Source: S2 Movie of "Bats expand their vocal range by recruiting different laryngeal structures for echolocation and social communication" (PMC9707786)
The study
The authors mount larynges taken from euthanised adult Daubenton's bats (Myotis daubentonii) in a setup that blows humidified air through them at controlled pressure, and film the laryngeal structures with a high-speed camera while recording any sound.

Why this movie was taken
It looks at the vocal membranes, thin membranes at the tips of the vocal folds. The ventricular folds were cut away to expose them. Individual MD13, used fresh, filmed at 125,000 frames per second (8 µs per camera frame); a frame number is printed at the top. The grey image is rotated so the glottal midline is vertical, along the anterior-posterior axis; which end is anterior is not stated. Coloured circles are not a stain: they are membrane edge positions detected by a neural network (DeepLabCut) at 10 levels, green to yellow on the left edge, red to magenta on the right. The side axis appears to be in pixels; no scale bar. The exact air pressure is not stated.

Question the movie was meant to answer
What, if anything, do the vocal membrane edges do during airflow, and how do the two sides and different levels compare over time?

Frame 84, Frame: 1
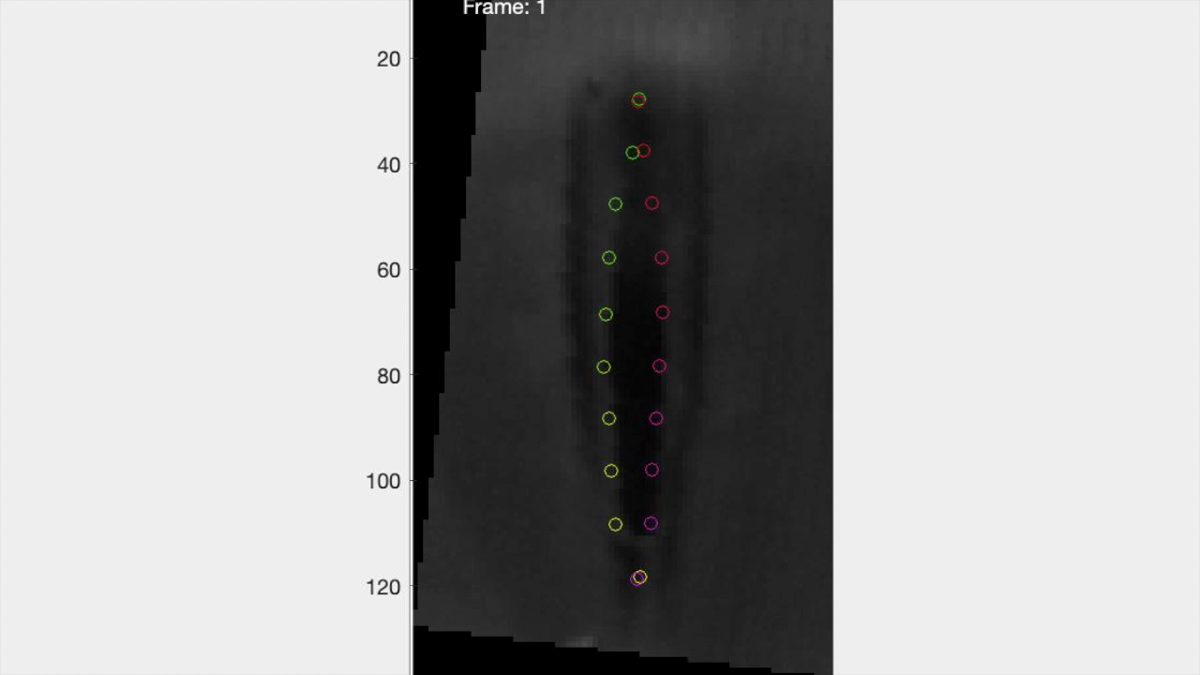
The vocal membranes stand apart along most of their length in this frame, leaving a spindle-shaped glottis through which air can pass. These are thin extensions at the tips of the paired vocal folds, and the dark slit between them is the airway. The tracked left and right edges meet at both ends and are widest apart near mid-length, at roughly a tenth of the glottal length. The gap is not symmetrical end to end: it narrows almost to nothing one level in from one end, but stays clearly open at the matching level of the other.

In a living bat, laryngeal muscles position and tense the folds while the lungs supply pressure. This larynx is excised, so no nerve or muscle drives it, and any oscillation must come from airflow acting on elastic tissue. In other vertebrate larynges, airflow transfers energy to the tissue and sustains vibration; light, tense membranes could probably do this at very high frequencies. With the ventricular folds removed, they cannot contribute to what follows.

The experiment asks whether the edges vibrate, and whether the two sides and all levels move in step. One frame cannot tell a static resting gap from the open phase of a cycle.

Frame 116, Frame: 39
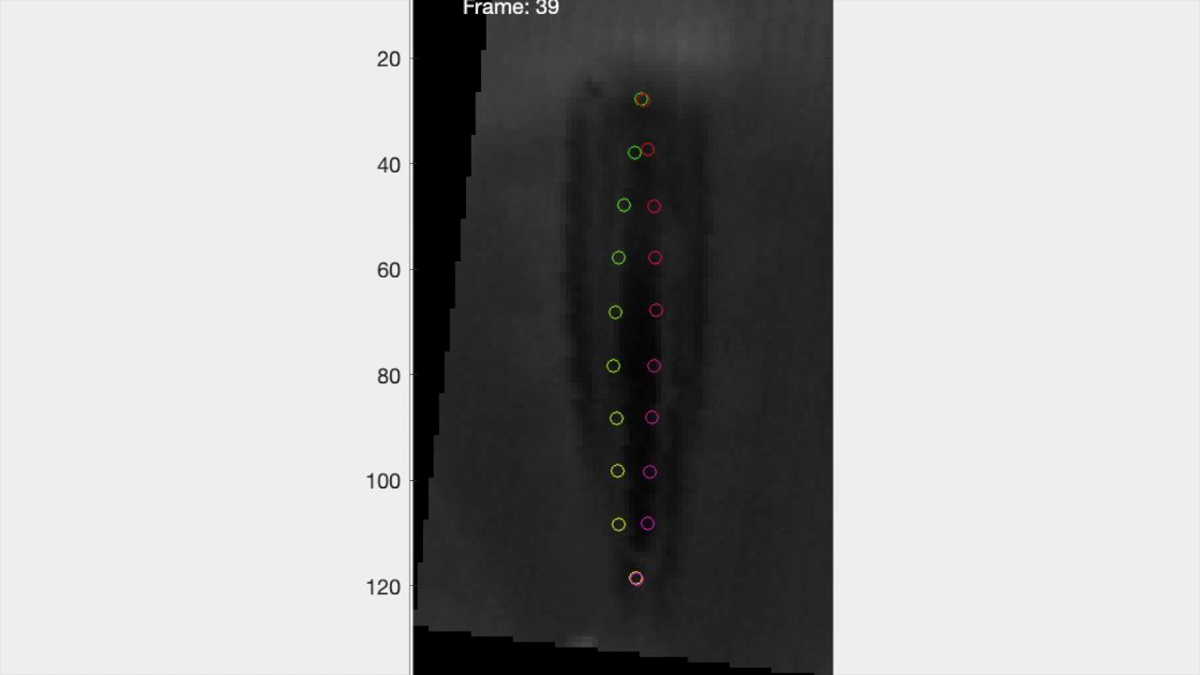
The vocal membranes are already vibrating: the gap in the first frame was one moment of a small, regular swing, not a fixed resting shape. The mid-length gap widens and narrows about every five camera frames, roughly 40 µs or 25 kHz, at first by only about a fifth of its width. By Frames 37 to 39 the swing is over half as large again, so the vibration is building up. Both sides move inward and outward together, the left somewhat farther. The outer margins barely move, so the motion is concentrated in the membranes. The mid-length gap never closes.

With no working muscle, airflow is the likely energy source and tissue elasticity the likely restoring force; each swing is far too quick for muscle to drive. In human voice onset, oscillation likewise grows until it reaches full amplitude [PMC4811624]. Whether the air pressure was changing here is not shown.

One end starts shut and still, then begins to part in each opening from about Frame 27, clearly at 37, while the other end stays shut. The vibrating length is probably spreading as the swing grows.

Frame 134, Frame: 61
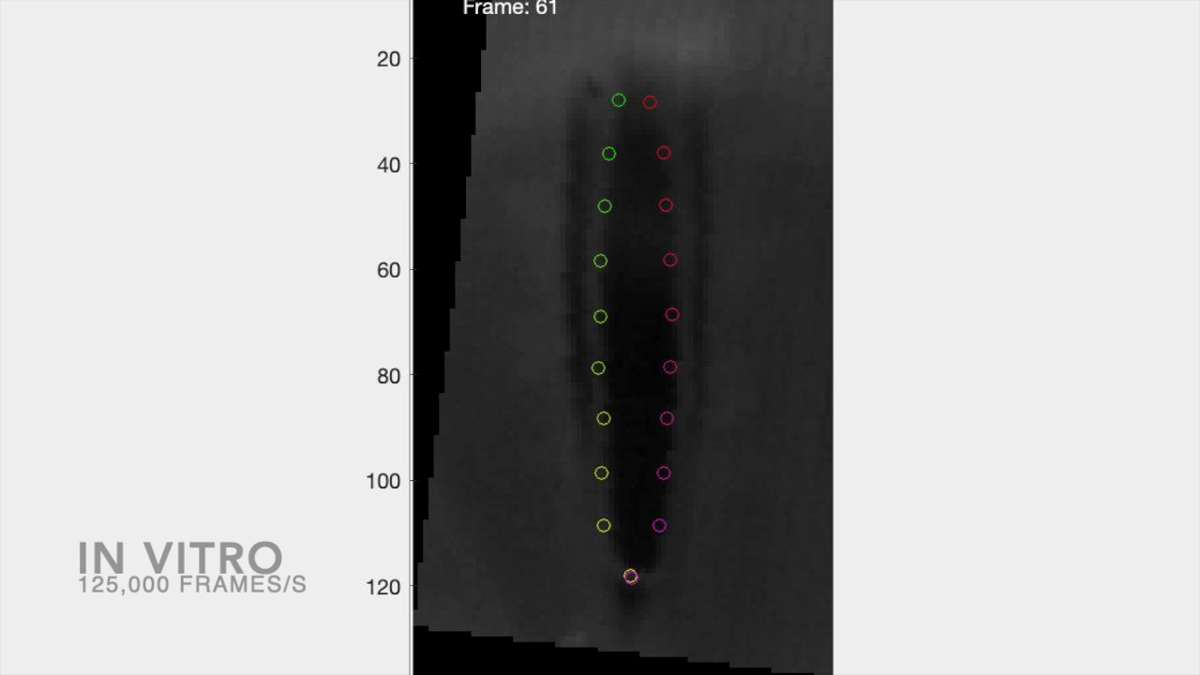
The vocal membranes swing farther over successive cycles, so the oscillation is still growing. They are widest at Frames 41, 46, 51, 56 and 61 and narrowest at about 39, 44, 49, 53 and 58, keeping the five-frame rhythm near 25 kHz. From the first cycle to the last, the narrowest mid-length gap shrinks by about a quarter while the widest grows by about a tenth, so the swing gains by well over half. Growth without working muscle suggests that airflow is adding more energy per cycle than the tissue loses.

The two edges part on nearly the same beat, the left farther, and all moving levels open and close nearly in step. The dark airway widens with them, so the tracking follows real tissue. A gap remains at mid-length even at the narrowest moment, so full closure is not shown.

The end that had begun to part now opens wider in each cycle, clearly at Frame 61, perhaps because it is less tightly tethered. The other end still stays shut.

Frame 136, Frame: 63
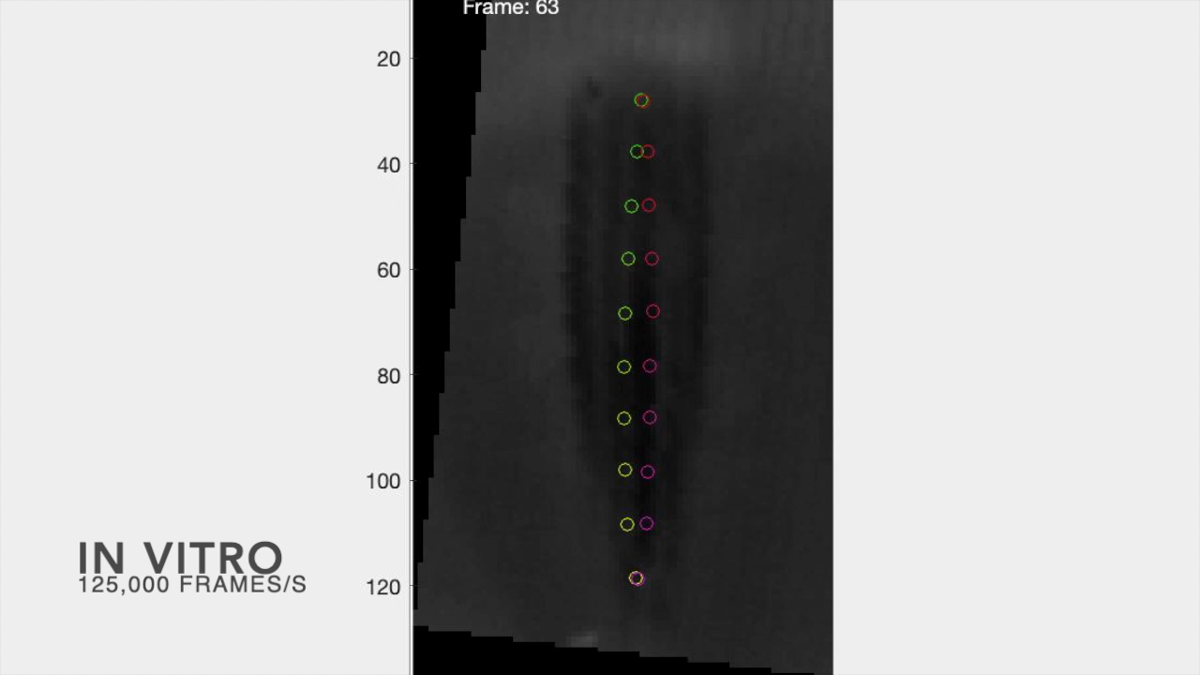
The vocal membranes are now closing. The mid-length gap falls by about 60% between Frames 61 and 63, which is 16 µs. It shrinks at Frame 62 and again, slightly more, at 63, so the recoil has not visibly slowed. Elastic tension is probably pulling the light edges back, with changing air pressure in the glottis perhaps helping.

Both edges swing inward together, the left slightly farther. Most levels lose a similar width, so the membranes move nearly in step along their length. The less tethered end, which opens only a little, therefore meets first, while mid-length stays open and full closure is still not shown. The outer margins barely move.

This narrowing comes five frames after the one at Frame 58 and is slightly deeper, so the rhythm holds and the swing is still building. Closing takes about two of the five frames, so there is no sign that one stroke is much faster than the other.

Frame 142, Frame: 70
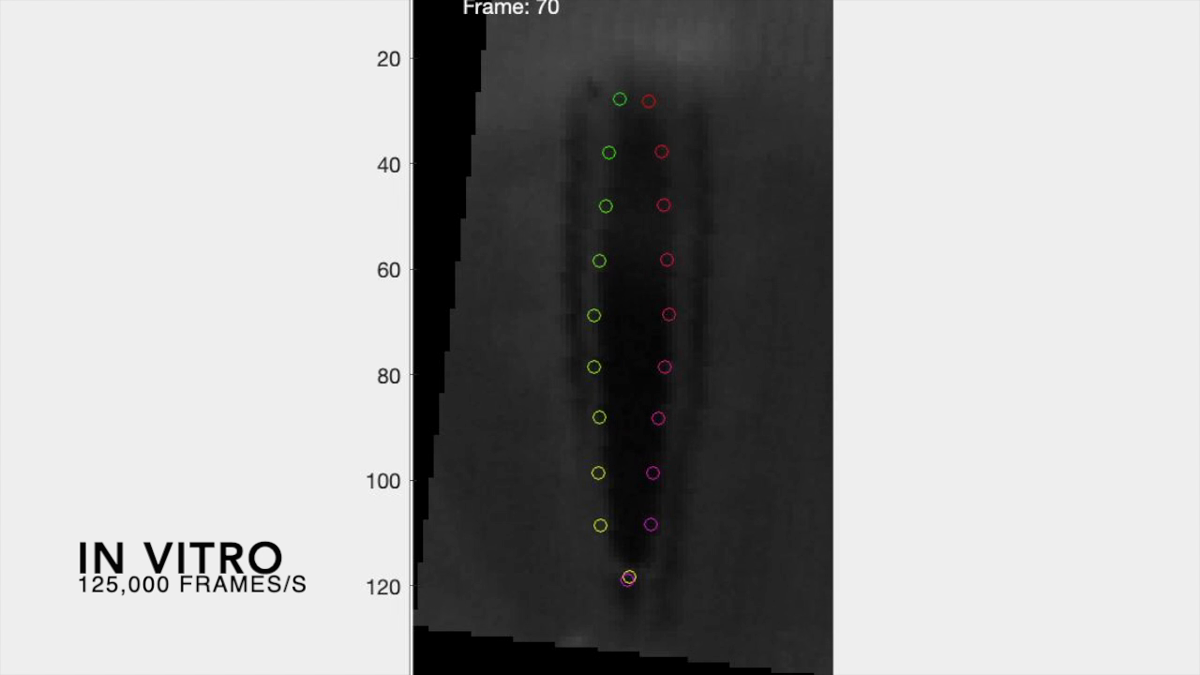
The vocal membranes keep the five-frame swing, and it is still growing. They are narrowest at Frames 63 and 68, wider at 64 and 69, and wide open at 65 and 70, which is about 40 µs per cycle, or 25 kHz. The narrowest gap shrinks by about a tenth from 63 to 68, and the opening at 70 is slightly wider than at 65.

The mid-length gap nearly triples within two frames of each minimum, so opening is about as fast as closing. A swing that grows without muscle suggests that airflow more than replaces the energy lost in each cycle.

Both edges part together along most of the length, but the less tethered end stays all but shut at 64 and 69 and parts a frame later. The left edge travels farther because the midline sways to that side in each opening, possibly from up-and-down motion viewed obliquely. Mid-length contact is still not seen.

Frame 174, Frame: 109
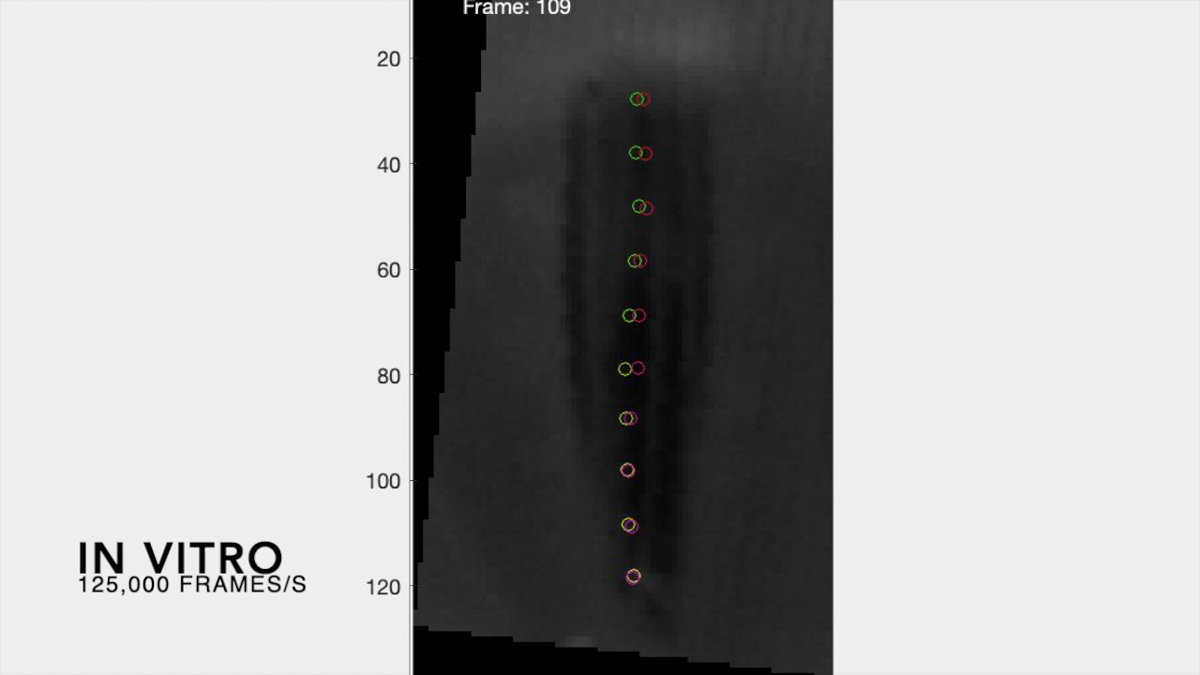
The vocal membranes have built up to the point of meeting. The narrowest mid-length gap falls steadily, from about a third of the open width at Frame 73 to about a fifth at 83 and a tenth at 103, where the tracked edges almost coincide at every level and the dark slit all but disappears. The open width stays about the same, so the swing is now growing inward, cycle by cycle, until closure is complete or nearly so within tracking error. Airflow has therefore probably been feeding in more energy than was lost. Repeated gating of airflow is what excites sound in other larynges [PMC4674827].

The end that had stayed shut joins in: it parts slightly from about Frame 81 and by 106 opens to half the mid-length width, about a frame after mid-length. Both ends now vibrate, so more of each membrane has been recruited.

The cycle is now slightly over five frames, just under 25 kHz. At 109 the edges nearly coincide, but the midline already sways left and a narrow dark slit remains, so parting has probably begun.

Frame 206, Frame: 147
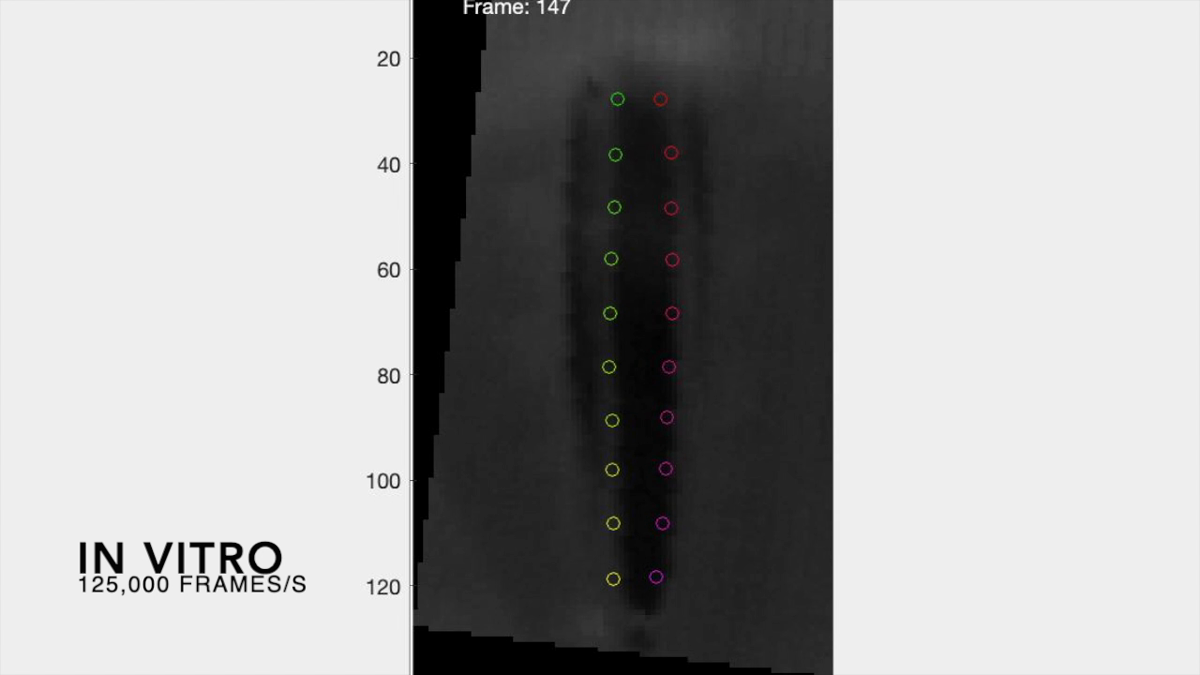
The vocal membranes now oscillate at a steady mid-length amplitude, closing fully or nearly so at Frames 128 and 134 and opening about as wide at 115 and 141. The build-up at mid-length has therefore levelled off; contact between the membranes may be what limits it. Compared with 122, Frame 147, which is also closing, is wider, which fits a cycle slightly longer than five frames, just over 40 µs.

Opening is not quite uniform along the length. At 115 mid-length is wide while the end that joined last is almost shut; at 141 that end has parted, and at 147 it stays open as the middle narrows. This suggests that it lags by up to about a frame, although these views come from different cycles. Late in this interval the airway also begins to open beyond the last tracked level there, so the vibrating length is still extending although mid-length is steady.

The left edge also seems to swing out and return slightly before the right, so the midline sways left in opening and recovers in closing. Unequal tension or an oblique view could cause this.

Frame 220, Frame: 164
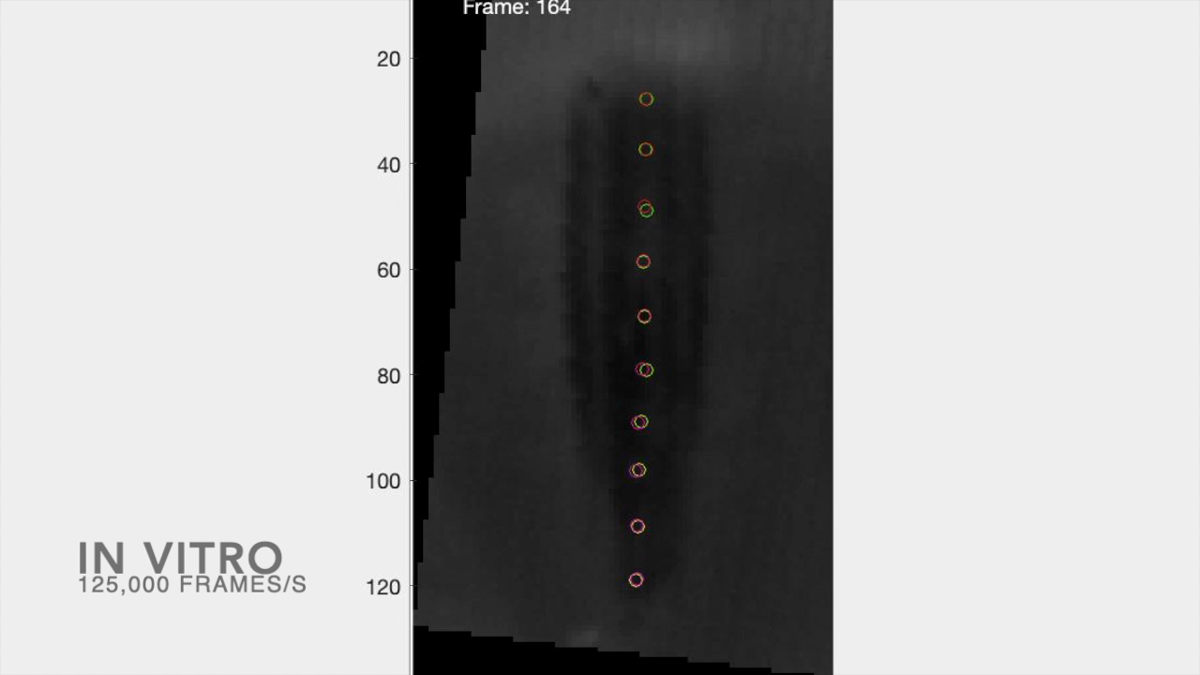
The vocal membranes keep cycling steadily, meeting along nearly their full length at Frames 149 and 164 and opening wide at 161. Full closures at 103 and 164 fit twelve cycles in 61 frames, or about 41 µs each (24 to 25 kHz), with no sign of the airflow-driven oscillation dying away.

The left edge leads the right. At 155, just after a closure, the left edge is already near its full outward position while the right has barely moved; at 153 and 158, just before closures, the left is almost back while the right is still out. The midline therefore sways left in opening and past the closed line to the right in closing, so my note that it merely recovers was incomplete. Unequal tension or mass could give this lead of roughly a frame or less, though vertical motion seen obliquely could mimic it.

One end again trails mid-length, narrower in opening (155) but as wide in closing (153, 158), while the opposite end shuts earliest.

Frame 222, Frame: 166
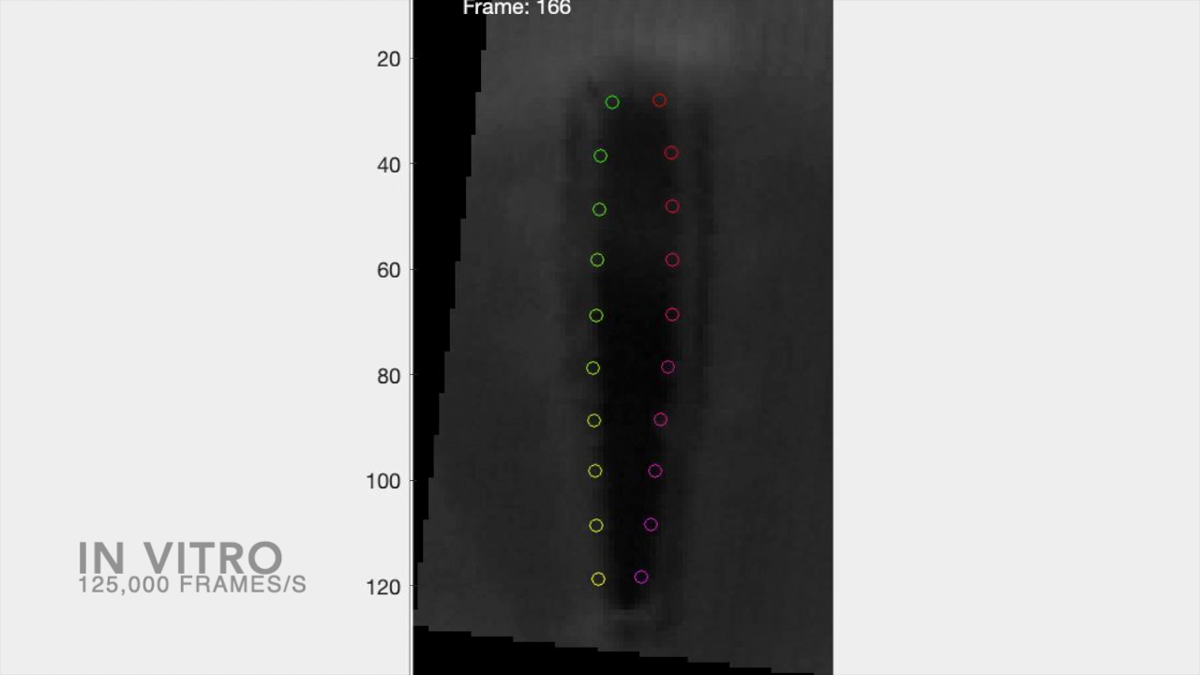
The vocal membranes go from closed to wide open in 16 µs, and these consecutive frames show the left-right lag within a single opening instead of across different cycles. In the first 8 µs only the left edge swings out, at mid-length by about four-fifths of its two-frame travel, while the right barely moves. By Frame 166 the right has swung out too, and the left adds only a little at mid-length. The left lead is therefore a large part of one frame, probably near a seventh of a cycle at mid-length.

The left edge does not part as one piece. Mid-length leads, and toward one end the edge makes about half its travel in the second step; the right edge moves more evenly.

Pressure built up below the closed membranes probably drives them apart. Unequal tension or mass could make the sides respond differently, though upward motion seen obliquely could still contribute to the sway.

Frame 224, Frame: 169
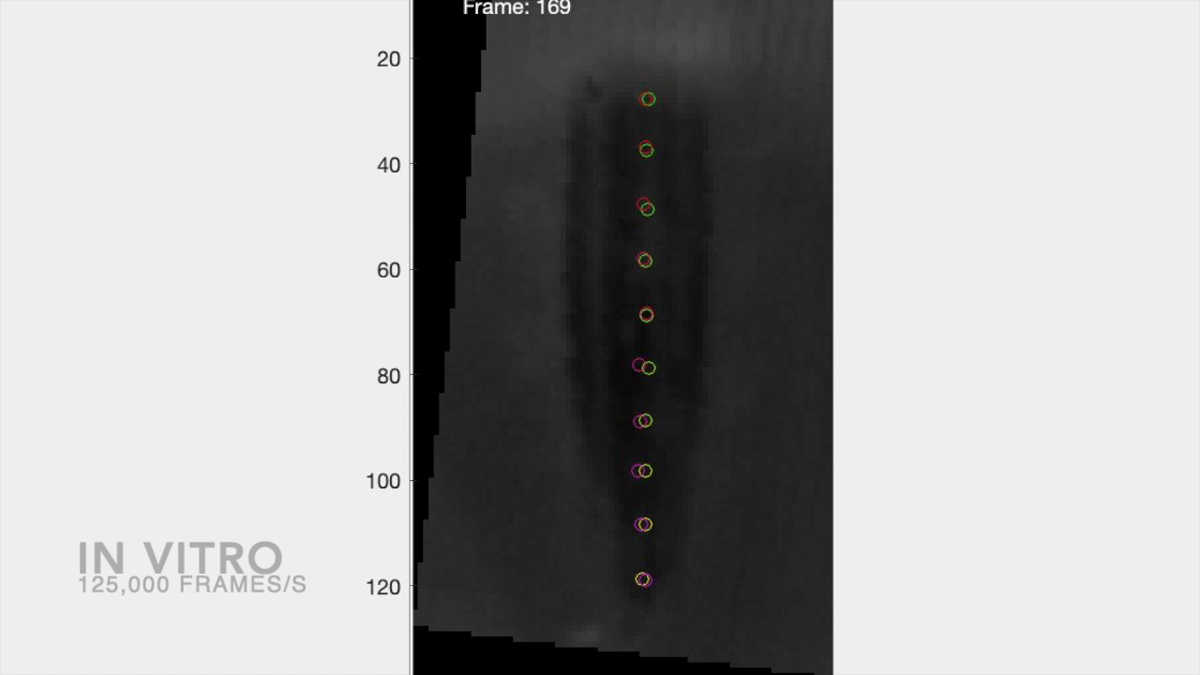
The vocal membranes complete one cycle here: they pass from wide open at Frame 166 back to closure at 169, five frames (40 µs) after the closure at 164, which fits the roughly 25 kHz rhythm.

The sides reverse at different times. By 167 the left edge is already swinging inward, while the right edge is at or just past its outer limit at mid-length and still moving outward toward one end. The left lead seen in opening therefore carries into closing of the same cycle. At that end the gap widens slightly as mid-length narrows by about an eighth, so the lengthwise lag is now visible within one cycle too. Differences in tension, mass or attachment could cause both delays.

Despite these lags, the edges meet along nearly the whole length by 169 and the dark airway disappears. The tracked edges cross slightly at several levels, which could be slight tissue overlap or tracking error. Such closure would throttle flow each cycle, while elastic recoil and falling glottal pressure probably drive it.

